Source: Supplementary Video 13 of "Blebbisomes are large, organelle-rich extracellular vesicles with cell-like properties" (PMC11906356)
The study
The authors study membrane-enclosed vesicles released by cultured cancer and normal cells, using live light microscopy, electron microscopy and protein analysis. They name one type of vesicle "blebbisome" and compare it with known types, including migrasomes.

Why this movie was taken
It shows both vesicle types in one field of B16-F1 mouse melanoma cells; no treatment is stated. It is a single grey-scale panel with no fluorescent marker. The technique is not given for this video, but the image looks like differential interference contrast (DIC), used for the paper's similar movies. The magenta arrowhead marks a blebbisome, yellow arrowheads mark migrasomes, and the green arrow marks the nucleus of the cell that the authors link to the migrasomes. Other cells and round bodies in the field are not identified. The field is 117 × 96 µm and the video covers 75 min; no clock is printed and the frame interval is not stated.

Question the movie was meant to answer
How do the two kinds of vesicle compare in origin, size and behaviour over time?

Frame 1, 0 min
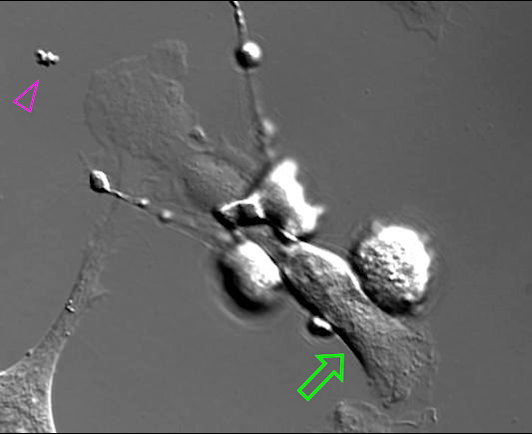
B16-F1 melanoma cells crawl by pushing out thin, actin-driven lamellipodia at the front while myosin contraction and adhesion release bring up the rear. In other work, cells that move on leave membrane tethers, called retraction fibres, anchored to the substrate, and migrasomes swell on them as tetraspanin- and integrin-rich compartments. Blebs arise differently: pressure pushes membrane away from the actin cortex, and a new contractile cortex can then pull it back. The movie sets these two systems side by side, asking whether each vesicle is tethered or free, how large it is, and whether it remodels itself.

At the start, the marked blebbisome lies isolated on the substrate as a compact cluster of rounded lobes roughly 5 µm across, with no visible link to a cell. Its lobes fit a blebbing surface, but one frame cannot show activity or origin. The cell whose nucleus is indicated is elongated and ends in a flat, spread region, probably a lamella. Beaded strands extend from the crowded area at its other end, with swellings up to about 6 µm; some may be retraction fibres, but no migrasome is marked yet and the overlapping cells obscure which cell owns each strand. A neighbouring cell spreads a broad, thin lamella toward the blebbisome, while the thick, rounded bodies nearby could be weakly attached, dividing or dying cells.

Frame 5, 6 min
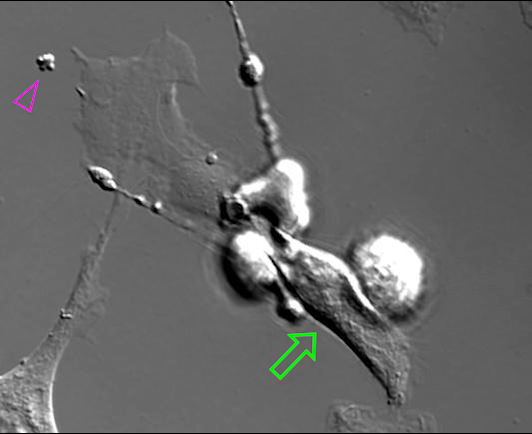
The cell with the marked nucleus is giving up its spread end before its body moves. The flat end narrowed from the side next to the high, rounded cell and now tapers to a point, yet the tip still sits where it was. The cell body stayed within about 0.5 µm; the arrow is redrawn nearer the crowd, but the cell beside it has not moved with it. I called that end a probable lamella; it now looks more like a rear forming. Adhesions along its margin are probably releasing under myosin tension while those at the tip hold, and the faint fibres along the receding margin could be early retraction fibres. No migrasome is marked yet.

The blebbisome stays detached, but its lobes have rearranged from an elongated cluster into a compact, roughly four-lobed one. This fits blebbing with its own contractile cortex, though tumbling could also contribute. The neighbour's lamella has meanwhile spread to within about 4 µm of it, with pointed corners probably held by adhesions. Swellings on the beaded strands slid a few micrometres, so these strands are still being remodelled.

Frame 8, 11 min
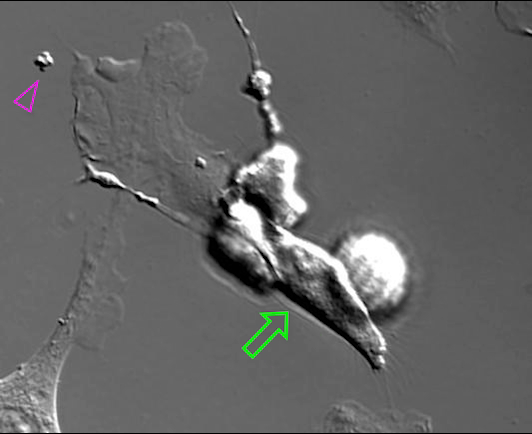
The cell with the marked nucleus is now clearly retracting its rear, and it is leaving membrane behind. Its tapered tip pulled in by about 8–9 µm, roughly 1.5–2 µm/min, while the cell body shifted only about 3 µm in the same direction. The rear therefore leads this change and the cell is shortening, as expected when tip adhesions give way under tension. Fine straight fibres now fan out from the tip over ground the cell just left, as expected of retraction fibres held by residual adhesions. None has an obvious swelling, so migrasome growth, if it comes here, lags behind retraction. A thin rim along the cell's flank is probably a low lamella, though it could belong to the adjoining rounded cell.

The blebbisome barely travels, yet its lobes have changed again into a tighter, irregular cluster. Repeated reshaping nearly in place favours its own blebbing over tumbling. The neighbour pushes out a broad new lobe and a ruffle on its far margin, consistent with actin assembly, but has not reached the blebbisome.

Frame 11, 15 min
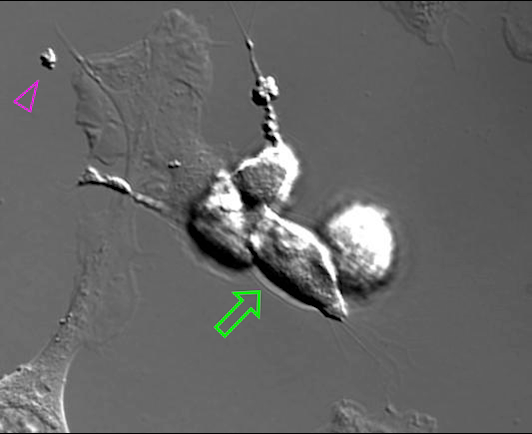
The cell with the marked nucleus is retracting its rear about twice as far as its body advances. The tip pulled in about 13 µm since 11 min, half as far again as in the step before, while the body advanced about 6 µm, so the cell shortened into a compact spindle. Probably rear adhesions are giving way under myosin tension. Those that hold keep drawing out membrane: the fan of retraction fibres now trails some 20 µm, still without clear migrasome-like swellings.

On the beaded strand above the crowd, the stretch nearest the rounded cell has broken up into a row of beads, consistent with pearling of a membrane tube under tension. The larger swelling further out has become a multi-lobed cluster about 6 µm wide, resembling the marked blebbisome. It could be a blebbing fragment still tethered to its parent, but nothing has detached.

The free blebbisome shifted about 1 µm and changed shape again, narrowing, which fits continued blebbing.

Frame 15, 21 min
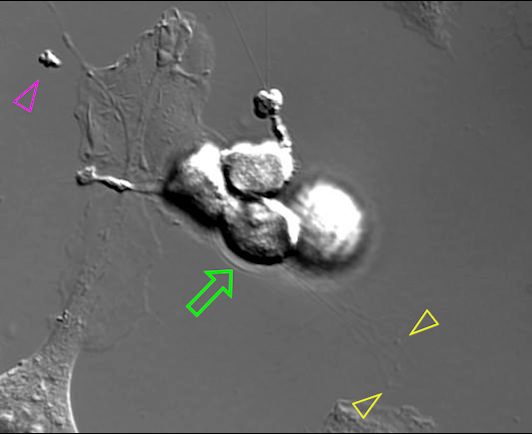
The cell with the marked nucleus has nearly finished retracting its rear, and the first migrasomes are now marked on the fibres it left. Its tip pulled in another 18 µm or so, the largest step yet at about 3 µm/min, and the body rounded up. The fibres stay anchored and now span over 30 µm. The marked swellings are barely resolved, at most about 1 µm, and sit far out on the fan, on the oldest ground abandoned; a similar unmarked one lies between them. That fits migrasomes growing after retraction, where adhesions hold.

The rounded cells all shifted about 8 µm the same way, so the marked cell may be partly towed by its neighbours. The neighbour's lamella has folded into ridges with a concave edge, suggesting contraction.

The pearled stretch has collapsed into a short stalk and its lobed cluster moved about 3 µm cellward with thin fibres trailing beyond, so it now looks more like a retracting tail than a fragment about to detach. The blebbisome, several times larger than either migrasome, changed shape again almost in place.

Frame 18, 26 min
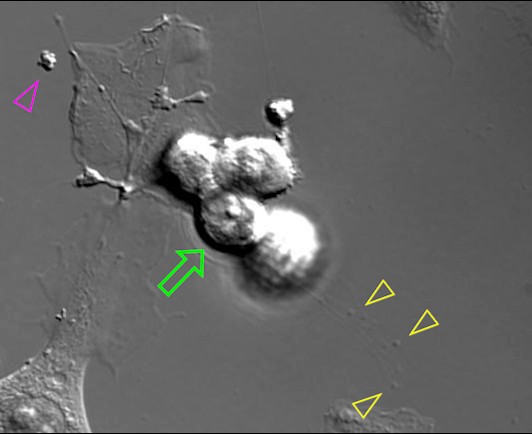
The retraction fibres are now maturing into a trail of migrasomes while the cell linked to them moves away. A third swelling is marked nearer the cell, and the two outer ones now stand out as round beads about 1 µm across, almost exactly where they were. Growth in place after retraction fits known migrasome assembly, in which tetraspanin-rich membrane swells at anchored sites; fluid or membrane entry is probable but not visible here.

The marked cell, now compact, advanced another 7 µm or so. The adjoining high, rounded cell swung about 13 µm around it and now hides the fibres' inner ends, so their continuity with the cell cannot be checked. This relative movement weakens my towing idea.

The neighbour's lamella has re-extended, filling its concave edge, so its folding was temporary. The lobed tail drew 2–3 µm closer to its cell, and one trailing fibre is no longer visible, probably released. The blebbisome, about 4 µm wide, reshaped from elongated to rounder nearly in place, still without a visible tether.

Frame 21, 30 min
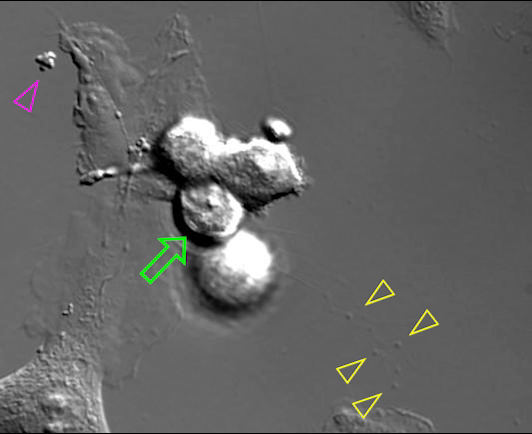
The migrasome trail keeps maturing where it was laid down. A fourth swelling is marked between the older beads, where none stood out at 26 min, while the first three stay within about 1 µm of their earlier positions. Membrane left behind is probably still flowing into or reorganising at anchored sites. The small unmarked swelling between the two outer beads persists but stays fainter than they are. One fibre now bends between its attachments, suggesting some tension was lost or an anchor slipped.

The marked cell moved a further 4–5 µm from its trail. The high, rounded cell swung about 10 µm around it, exposing more fibre but still covering the inner ends, so a continuous link remains unproven.

The lobed tail drew almost 4 µm inward and became a smoother oval against its cell as its stalk shortened, which strengthens the case for retraction. The neighbour's lamella folded and notched inward again while spreading a thin ruffled lobe at one corner, so protrusion and contraction continue together. The blebbisome changed from rounded to angular almost in place, consistent with continued self-driven reshaping, unlike the beads, which stay round.

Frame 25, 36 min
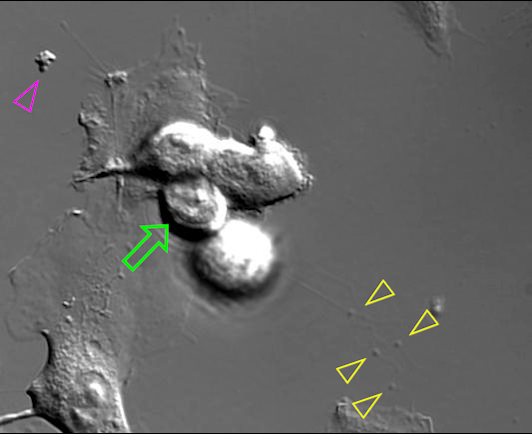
The migrasomes are still growing while the neighbouring cell gives up its hold near the blebbisome. The migrasome marked last gained contrast fastest, by about 70%, and the others rose less, so membrane or fluid probably still enters at these sites. All four stay within about 1 µm of their places. The unmarked swelling between the outer two has faded instead, so not every swelling was stabilised; in other work, swellings that gain little tetraspanin-4 shrink back (PMC9950420). The fibre that had bent is straighter, suggesting tension was regained. The marked cell moved another 3–4 µm, and the high, rounded cell still hides the fibre's inner end.

The neighbour's lamella corner recoiled about 15 µm into a ruffled clump, probably as contraction outpulled its adhesions. A straight fibre that already projected beyond that corner at 15 min still reaches its outer anchor, so it predates the collapse and part of the contact held. The blebbisome stayed put and only rearranged its lobes, which argues against a mechanical link to that lamella.

The lobed tail shrank into a knob on its cell, so retraction is nearly complete. The large lower cell advanced about 8 µm toward the crowd, its flank becoming concave beside a thick trailing process, as expected of a cell pulling against a remaining adhesion.

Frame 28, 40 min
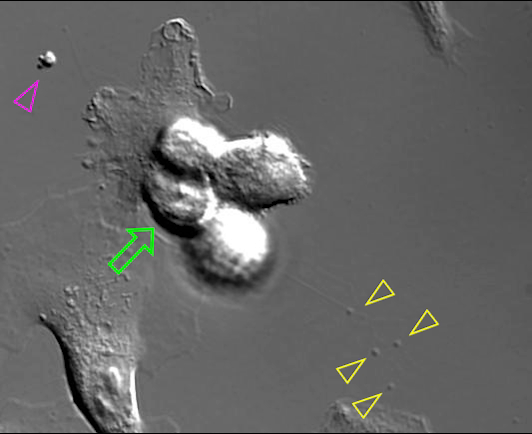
The neighbouring cell is rebuilding its spread margin after the collapse. Its spiky upper edge has been replaced by a smooth lobe with a ruffled tip, and a second lobe has spread beside the recoiled corner, so actin-driven protrusion has resumed. The beaded strand along its near side has gone; since that strand ran to a rounded cell of the crowd, it was probably that cell's tail, now released and withdrawn. The fibre to the abandoned corner is barely visible.

The lower cell has released its thick trailing process and its nucleus advanced about 5 µm, which supports the earlier idea that it was pulling against an adhesion. The knob left from the lobed tail is no longer distinct on its cell, so it was most likely absorbed rather than shed.

The marked nucleus moved about 2–3 µm further from its trail. All four migrasomes remain within about half a micrometre of their places and stand out more strongly, so they probably keep growing without their parent cell coming back. The blebbisome instead went from several similar lobes to one dominant round lobe with smaller ones beside it. That fits inflating and retracting blebs, though images minutes apart cannot follow a single bleb.

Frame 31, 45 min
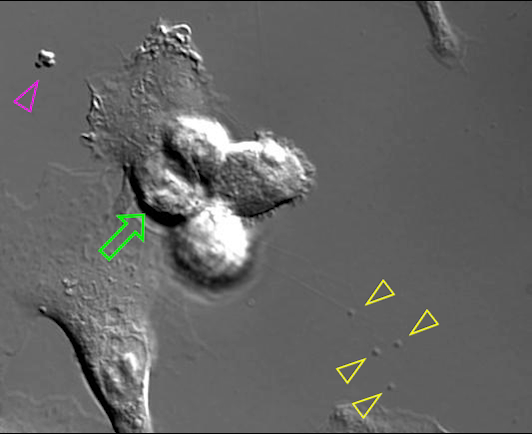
The neighbouring cell is rebuilding its lamella as one continuous sheet: its two lobes have merged, filling the gap between them by actin-driven spreading. The new margin is thrown into ruffles, and the curled process on its far side has been withdrawn, so protrusion still outpaces stable adhesion. The lower cell is also migrating; its nucleus advanced about 4–5 µm, and the faint edge of its broad lamella probably spread several micrometres toward the crowd.

The marked nucleus moved nearly 4 µm further from its trail. The high, rounded cell shifted a similar distance, uncovering more of the retraction fibres, which converge toward the crowd roughly in line with the marked cell. That supports the assigned origin, although the last stretch remains hidden. All four migrasomes stay in place and gained only a little contrast, so their growth appears to be slowing.

The blebbisome's dominant lobe has given way to several similar ones, again without travel, as expected if that bleb retracted while others inflated.

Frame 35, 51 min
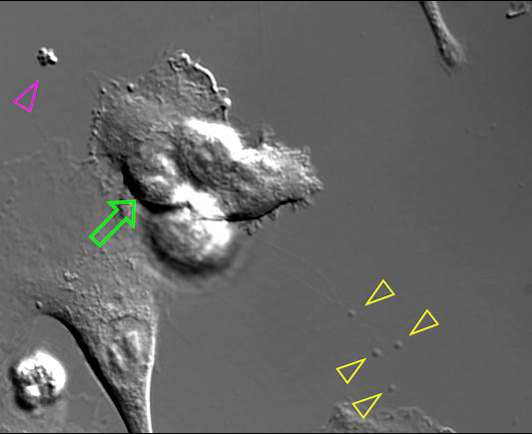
The neighbouring cell's lamella has collapsed again along its far margin. The ruffled tip pulled in about 6–7 µm and became a thick, smooth ridge, as expected when protrusion stalls and the edge folds back under contraction, so the sheet rebuilt by 45 min was poorly anchored. The lower cell still migrates steadily: its nucleus advanced about 4 µm, its lamella's faint edge moved several micrometres forward, and its rear stays drawn out.

The marked nucleus moved another 3–4 µm from its trail. The high, rounded cell shifted about 5 µm, exposing the retraction fibre up to the edge of the adjoining spiky cell, where it disappears. Its direction still suits the marked cell, but that neighbour could cover or own the last stretch. The four migrasomes have not moved, and any further growth is slight, so they hold their places independently of the cell's position.

The blebbisome rearranged into several small lobes almost in place. A granular, rounded body about 12 µm wide has appeared beside the lower cell; it probably drifted in as a loose or dying cell.

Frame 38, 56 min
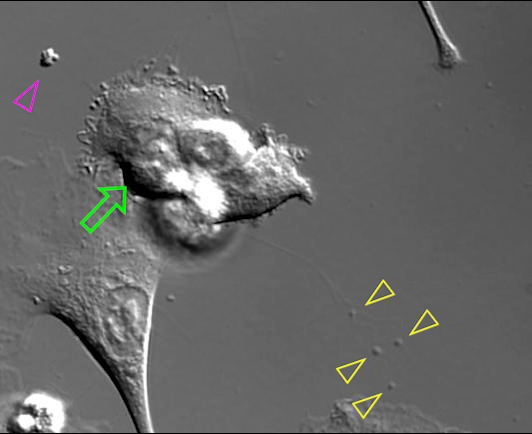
The lower cell is speeding up. Its nucleus advanced about 6 µm while its rear thinned to a narrow tail and the corner of its concave flank hardly moved, as expected when contraction draws the body forward between adhesions that still hold.

The neighbouring cell has lost its folded ridge. Its far corner pulled in several micrometres and is now edged with small ruffles, while its near side spread about 3 µm, so protrusion is probably shifting there. The adjoining spiky cell has drawn its broad end into a point, perhaps the start of a new rear.

The marked nucleus moved another 3–4 µm from its trail. The retraction fibre, straight before, now bows between the innermost migrasome and the crowd, so it has probably lost tension; its cell end is still hidden. All four migrasomes stay in place, unchanged in size, although another cell's lamella is widening near the outermost one.

The blebbisome again rearranged its lobes almost in place. The granular body shifted about 8 µm, which supports its being loosely attached.

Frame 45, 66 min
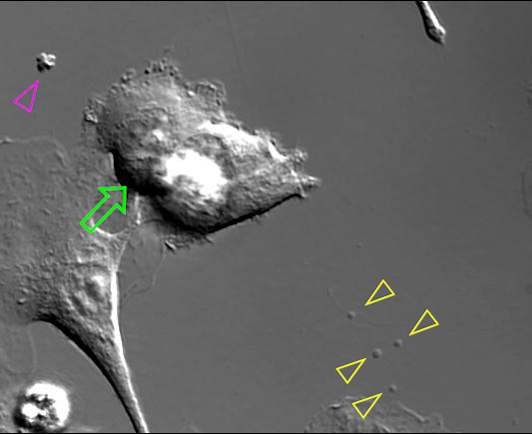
The migrasomes now appear to be cut off from their parent cell. The retraction fibre was still faintly visible at 60 min, but by 66 min only a stub of about 8 µm remains near the innermost migrasome, so it has probably snapped or released. In other work, retraction fibres eventually break and migrasomes stay adhered where they formed, with integrin on their lower side (PMC5674152). All four stay within about 1 µm of their places, and none shrinks or recoils with the fibre. The one marked last is now the largest, apparently about 1.3 µm across.

The high, rounded cell is settling: it lost its tall outline by 60 min and now has small ruffles along its base, as expected of re-adhesion. The lower cell keeps moving, its nucleus advancing about 9 µm since 56 min in two similar steps but turning in direction. Its flank swept inward and an oval gap opened between taut strands in its lamella, probably where contraction pulled adhesions loose.

The neighbour's ruffled protrusion extended about 7 µm, then withdrew, and the lamella near the outermost migrasome has narrowed rather than widened. The blebbisome again took a four-lobed form, shifting only about 1 µm. A particle of about 1 µm lay beside it at 60 min and was gone by 66 min; it could be a shed bleb, but loose particles also drift elsewhere in the field.

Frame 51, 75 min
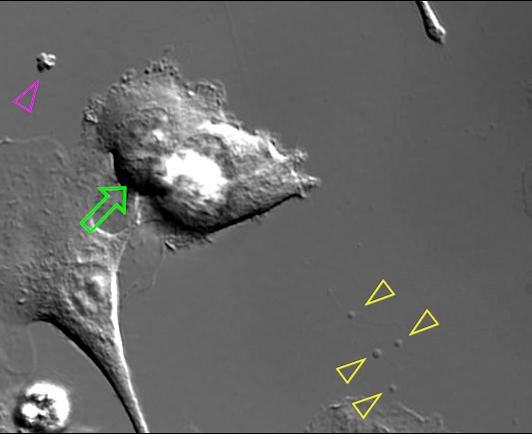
No biological change can be read from this interval. Even the ruffles and the blebbisome's lobes, which had been changing at every earlier step, are identical from 66 to 75 min, so the movie is holding its last image. This is not evidence that the cells or the blebbisome became quiet, nor a further test of migrasome stability or of the fibre's apparent break. If the 75 min of recording ends where the hold begins, images were taken just under 6 min apart, as in the paper's companion migrasome movie; the earlier times are then compressed and the speeds I gave roughly 15% too high.

The comparison therefore rests on the moving part. The four migrasomes appeared as swellings of about 1 µm on retraction fibres behind a departing cell, grew in place mostly before 45 min, the largest to about 1.3 µm, and stayed round and anchored. The blebbisome, about 4–5 µm, repeatedly reshaped without a visible tether, probably through its own contractile cortex. Its origin was not seen, and the last stretch of fibre linking the migrasomes to the marked cell was never fully exposed.

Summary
B16-F1 cells migrate by balancing actin-driven protrusion against contraction and adhesion. Here, the cell with the marked nucleus first narrowed its spread end while its body stayed put (0–6 min), then retracted that rear ever faster, reaching about 3 µm/min by 21 min, and left retraction fibres over the ground it abandoned. Migrasomes were marked on these fibres at 21 min; three stood out by 26 min and four by 30 min. They grew in place as the cell moved away, mostly before 45 min, while an unmarked swelling among them faded by 36 min. All four persisted after the visible fibre apparently broke between 60 and 66 min. The blebbisome was already isolated at 0 min and kept rearranging its lobes almost in place, probably by inflating blebs and retracting them with its own contractile cortex. Meanwhile, a neighbouring cell's lamella collapsed at 36 min, was rebuilt by 45 min and folded back by 51 min, and the lower cell migrated toward the crowd. Motion stops after 66 min because the last image is held, so times are approximate.

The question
The movie answers clearly for size and behaviour, but only partly for origin. The blebbisome is about 4–5 µm across and repeatedly reshapes without a visible tether (0, 15, 36 and 51 min). The migrasomes begin at about 1 µm or less, the largest reaches about 1.3 µm, and they stay round and anchored (36, 51 and 66 min). Their only change is slow growth. That the blebbisome drives its own reshaping is inferred, since no actin or myosin was labelled and images several minutes apart cannot follow single blebs.

The migrasomes arose on fibres behind a retracting cell (15–30 min), and the fibres' direction supports the marked cell as parent, although other cells hid the last stretch. The blebbisome's origin was never seen. One blebbisome and four migrasomes from one trail limit generalisation, and this blebbisome is small beside the reported average of about 10 µm (PMC12540046).

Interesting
First, a cell's beaded tail pearled and carried a lobed, blebbisome-like cluster at 15 min, then shortened and was probably absorbed by 40 min. Such tails might occasionally shed blebbisomes; this is speculative, as none detached. Longer imaging with membrane and myosin labels, with and without blebbistatin, could test it.

Second, the migrasomes persisted after their fibre apparently broke, suggesting that substrate adhesion, rather than the cell, holds them, as reported for integrin on their lower side (PMC5674152). I am confident they stayed in place and fairly confident of the break, though a very faint fibre can escape detection. Membrane-labelled imaging, laser cutting of fibres and integrin blocking would test this.

Third, four swellings grew while one beside them faded between 30 and 36 min. This resembles the two-stage scheme in which swellings form first and only those recruiting tetraspanin-4 are stabilised (PMC9950420). The fading is visible, but the cause is a guess, because no tetraspanin was labelled and there is one example. Tracking tetraspanin-4 and swelling size together at higher frame rate would test it.

